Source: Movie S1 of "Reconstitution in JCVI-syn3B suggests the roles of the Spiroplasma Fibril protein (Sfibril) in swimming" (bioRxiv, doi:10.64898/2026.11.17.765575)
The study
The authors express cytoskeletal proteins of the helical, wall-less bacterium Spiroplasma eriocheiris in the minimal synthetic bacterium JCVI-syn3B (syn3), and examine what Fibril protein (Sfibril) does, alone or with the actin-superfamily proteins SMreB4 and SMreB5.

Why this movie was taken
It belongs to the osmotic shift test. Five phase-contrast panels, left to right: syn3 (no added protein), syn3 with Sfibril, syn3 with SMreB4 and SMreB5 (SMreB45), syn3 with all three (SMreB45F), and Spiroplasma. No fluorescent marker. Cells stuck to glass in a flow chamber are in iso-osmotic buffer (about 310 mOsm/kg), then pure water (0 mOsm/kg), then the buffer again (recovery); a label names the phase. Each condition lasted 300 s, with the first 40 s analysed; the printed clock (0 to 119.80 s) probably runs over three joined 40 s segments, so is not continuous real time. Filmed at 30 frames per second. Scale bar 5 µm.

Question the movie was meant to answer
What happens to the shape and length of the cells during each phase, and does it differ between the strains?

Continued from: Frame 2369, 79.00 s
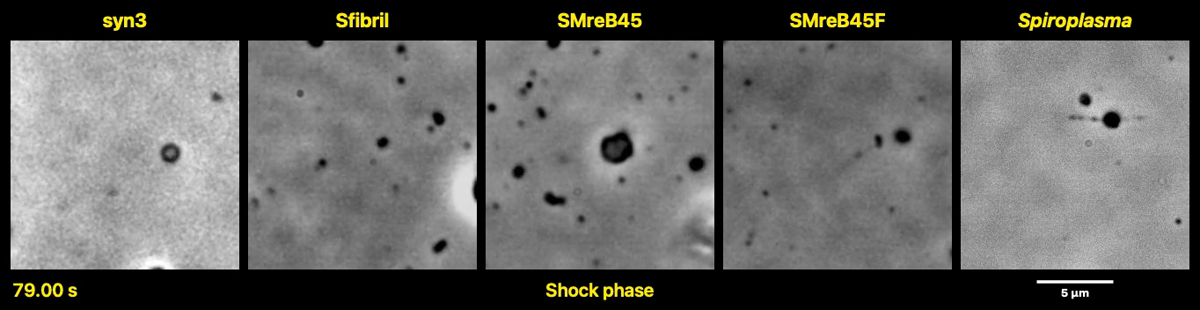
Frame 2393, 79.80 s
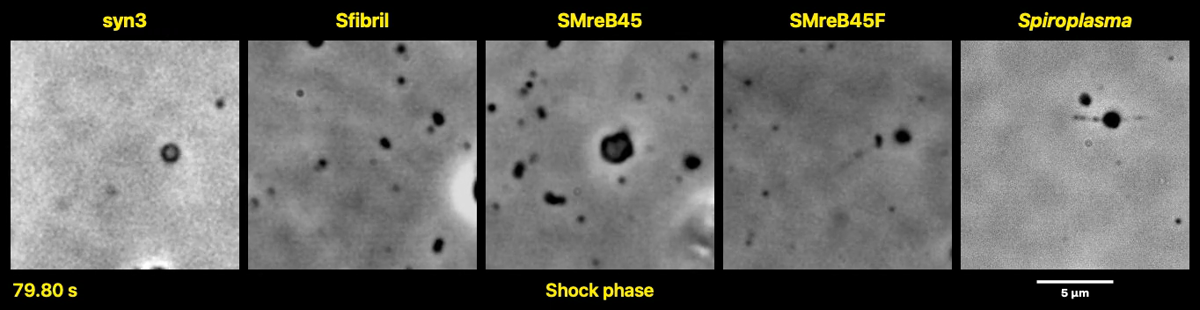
The cells hold the shapes that water entry left them in, with no new swelling, lysis or loss of contrast in these 0.8 s. The syn3 ring and the dented SMreB45 envelope keep their size and pale centres, as expected of torn cells no longer inflated by turgor. Spiroplasma keeps its dark bulge on a straight, beaded axis about 5 µm long, so any further draining is too slow to see here. SMreB45F keeps its round body, the small fixed piece and its faint trailing thread.

The Sfibril cell again turns between a dot and a short oval. If it is intact, it has not become a perfect sphere, perhaps because its spare membrane is not yet used up. Oval and lobed neighbours in the SMreB45 field are weaker evidence: several had already lost their halos, so small dark bodies there may be remnants of burst cells. Darkness alone does not prove that a small cell is intact.

If the clock joins 40 s segments, this is near the end of the filmed shock, not of the 300 s exposure, so cells still dark here may yet lyse before buffer returns.

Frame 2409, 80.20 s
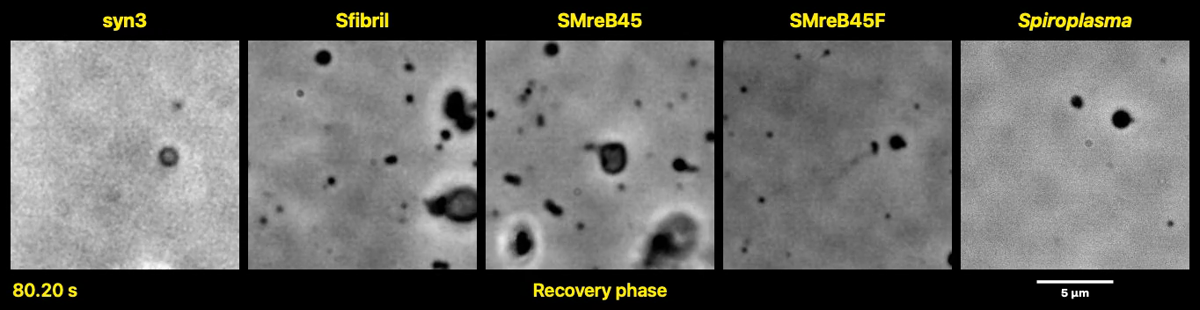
The label switches to recovery, but the change at this step is the later outcome of the water shock that was not filmed, because buffer took several seconds to act last time. Spiroplasma has lost its straight, beaded arms: by 80.00 s it is a dark sphere, slightly larger than the former bulge, with a tiny nub. Relative to its neighbour, the sphere sits about 1 µm toward the end of its shorter arm, as if the body had drawn in toward the anchor there. The paper's Movie S2, which appears to follow this same cell for longer, shows the beaded arms being drawn into the bulge over about the next 10 s in water. Its scaffold therefore delayed rounding rather than preventing it, and its darkness suggests no lysis.

Sfibril and SMreB45F also stay dark, so their focal cells probably survived. SMreB45F's small piece still carries its roughly 3 µm thread. The syn3 ring persists. The SMreB45 ghost is paler and flops from round to a blunt, tailed outline, as expected without turgor. Its neighbours switching from dots to rods within 0.2 s are turning, not yet recovering.

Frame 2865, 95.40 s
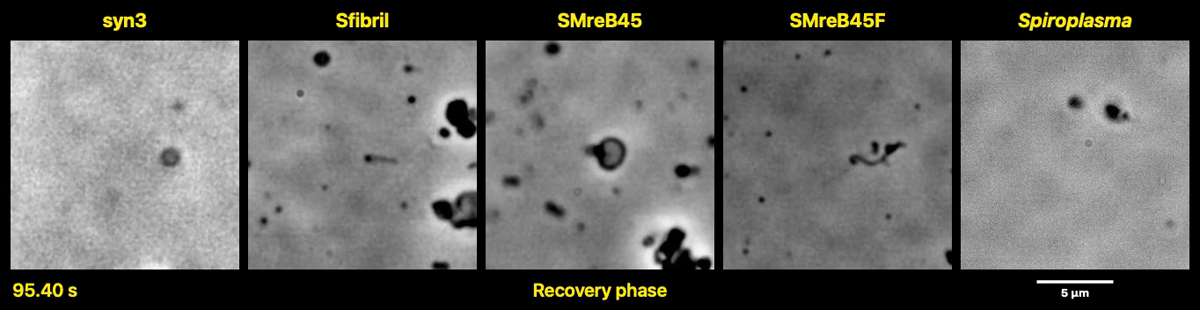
Buffer is now drawing water back out of the intact cells, freeing membrane that swelling had taken up. SMreB45F responds first: from 82 s its round body sags beside the small fixed piece while a stalk still joins it to its anchored tip. By 84 s it has come away from the piece, and it then draws out into a thin tube, bent back in a hairpin and reaching about 5 µm from the anchor at 86.6 to 88 s. The tube then shortens to about 3.8 µm, its end curled. The Sfibril cell draws out from an oval to a faint rod over 3 µm long by 87 to 87.8 s, then shortens toward 2 µm, with a dark head and thin tail. Fibril could guide this, but flow can also pull slack membrane into tubes. That both cells change shape with the buffer shows that their membranes were sealed.

Spiroplasma lags, staying spherical until 87.8 s. It then puts out short buds, and its body moves 1 to 2 µm away from the anchor while a thin tail, curved by 93 s, still joins them. The tail shows one bend, not a row of helical waves, so helix re-formation cannot be claimed. The body shrinks too, though the later blur is partly focus.

The syn3 ring and SMreB45 ghost do not elongate, as expected of torn cells that cannot respond osmotically. Dark SMreB45 neighbours barely lengthen, but several may be remnants themselves.

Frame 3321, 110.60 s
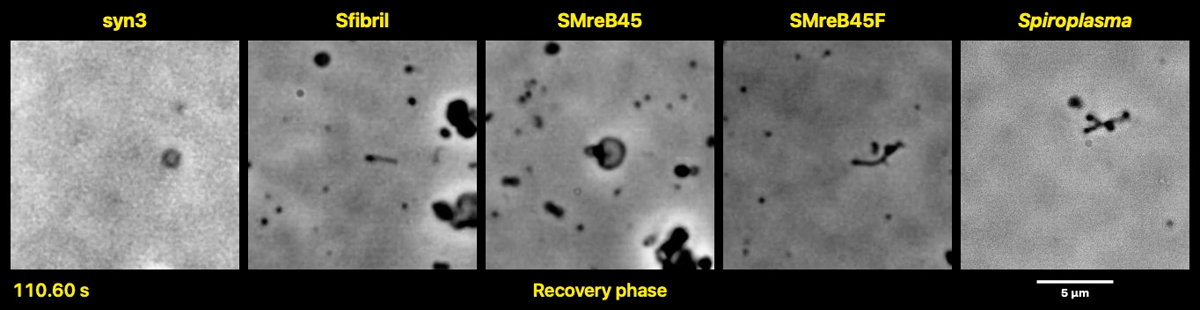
Spiroplasma now collapses from its swollen shape, but into branches rather than a helix. Its body becomes small and angular by about 100 s, and by 101.4 to 103 s several arms radiate from it across about 3 µm, with fainter, thinner processes sweeping beyond them. By 106 s the sweeping processes have gone, and an X-shaped cell with knobbed ends then holds almost unchanged. Buffer has probably drawn out water faster than the ribbon could reorganise the cell, so spare membrane folded into tubes with cytoplasm caught in the knobs. The ribbon may be displaced or broken, though it was already tangled before the shock, and some arms may simply have come into focus.

SMreB45F's curled process straightens by about 98 to 100 s and then keeps its shape, lying beside but not visibly joined to the small fixed piece. The Sfibril cell stays near 2 µm, so their elongation has largely finished. The syn3 ring and SMreB45 ghost remain unresponsive, consistent with lysis.

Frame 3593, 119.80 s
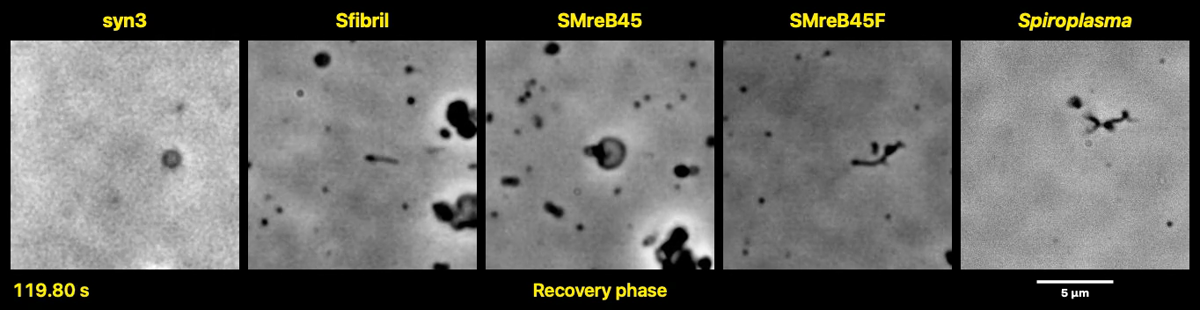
Shape recovery has stalled in every focal cell by the end of filming, suggesting that the fast water loss is over. The Sfibril cell keeps its dark head and thin tail at a little over 2 µm, close to its starting length. SMreB45F keeps a thick part near its anchored tip and a thin, bulb-ended process, about 3.8 µm in all against about 4 µm at the start. What looks like a branch on it is the small fixed piece, with a gap between them.

Spiroplasma's knobbed X gives way by 113.6 s to a thinner, forked body, still only about 3 µm across, which then holds. A distant spot in its field sharpens at the same step, so a focus shift probably explains much of this, rather than further shrinkage. The cell has regained neither its helix nor its original 11 µm, so its native scaffold did not restore its shape within this window.

The syn3 ring and the SMreB45 ghost remain unchanged, as expected after lysis. Both focal syn3 cells that carry Fibril survived and lengthened again, but one cell per strain cannot establish that Fibril is the cause, and the rest of the 300 s recovery is unseen.

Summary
These wall-less cells depend on their membrane, and any internal scaffold, to hold shape against water entry. In iso-osmotic buffer (0 to about 40 s) all five focal cells were elongated, syn3 included. Spiroplasma began as a finely waved filament of about 11 µm, flexed repeatedly, then collapsed within 0.4 s at about 7.8 s into a tangle near its anchor with a loose, sweeping arm. The SMreB45F body proved to pivot free of its apparent side branch, which stayed fixed to the glass. After the switch to water, the four syn3-based cells were rounding by 48 s, probably using spare membrane to accommodate water. Syn3 burst at about 51.3 s and SMreB45 at about 65.1 s, each leaving a pale ghost, while several SMreB45 neighbours lost their halos at 48 to 51 s; Sfibril and SMreB45F stayed dark. Spiroplasma formed a bulge at the old tangle on a straight axis that shortened from about 7.7 to 5 µm, and was a sphere by 80 s, after unfilmed shock time. Once buffer returned, SMreB45F and Sfibril drew out into thin tubes between about 82 and 88 s, then shortened. Spiroplasma changed later, becoming branched and about 3 µm across. The ghosts did not recover.

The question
The movie answers partly. Water shortened and rounded every strain, but Spiroplasma more slowly: at 79.00 s it still has a straight axis while the others are compact. In recovery (119.80 s), Sfibril returns to a little over 2 µm, near its starting 1.9 µm, and SMreB45F to about 3.8 µm against about 4 µm, whereas syn3 and SMreB45 remain ghosts. Spiroplasma regains neither helix nor length. One focal cell per strain, different starting sizes, pivoting, defocus and unfilmed intervals prevent a firm comparison from this movie alone. The study's figure legend, with 8 to 16 cells per strain, points the same way: recovered length did not differ detectably from the start in Sfibril (p = 0.31) and SMreB45F (p = 0.74), but did in syn3, SMreB45 and Spiroplasma. No detectable difference is not proof of full recovery. Fibril may therefore favour re-elongation without preventing rounding.

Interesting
First, both focal cells lacking Fibril burst and both syn3-based cells carrying it did not. Fibril might protect the membrane, or these cells may simply have had more spare membrane for their volume. Confidence is low: in the paper's Movie S2 pale, ghost-like bodies also lie among SMreB45F cells, and small remnants can stay dark. The firmer link is with length recovery. Lysis could be scored with a membrane-impermeant dye in many cells matched for size.

Second, Spiroplasma swelled at one site, kept a straight axis, then deflated into branches. The swelling arose where the body had been folded before the shock, so the fold may have chosen the site; the straight axis could reflect the ribbon or attachment at both ends. In Movie S2 other Spiroplasma cells also round and several deflate into bent or branched forms, so this is not peculiar to one cell. Whether the membrane detached from the ribbon, or the ribbon was displaced or broken, is a guess. Cryo-electron tomography of cells frozen at each phase, or a labelled Fibril with a membrane dye, would test it.

Third, the syn3 filament beaded at about 15 to 17 s in iso-osmotic buffer and partly changed back by 25 s while a terminal knob formed, as flow slackened. This suggests tension-driven pearling of an unsupported tube. Confidence is moderate for beading, low for cause. Stepping flow at constant osmolarity, with fixed focus and a membrane dye, would test it.

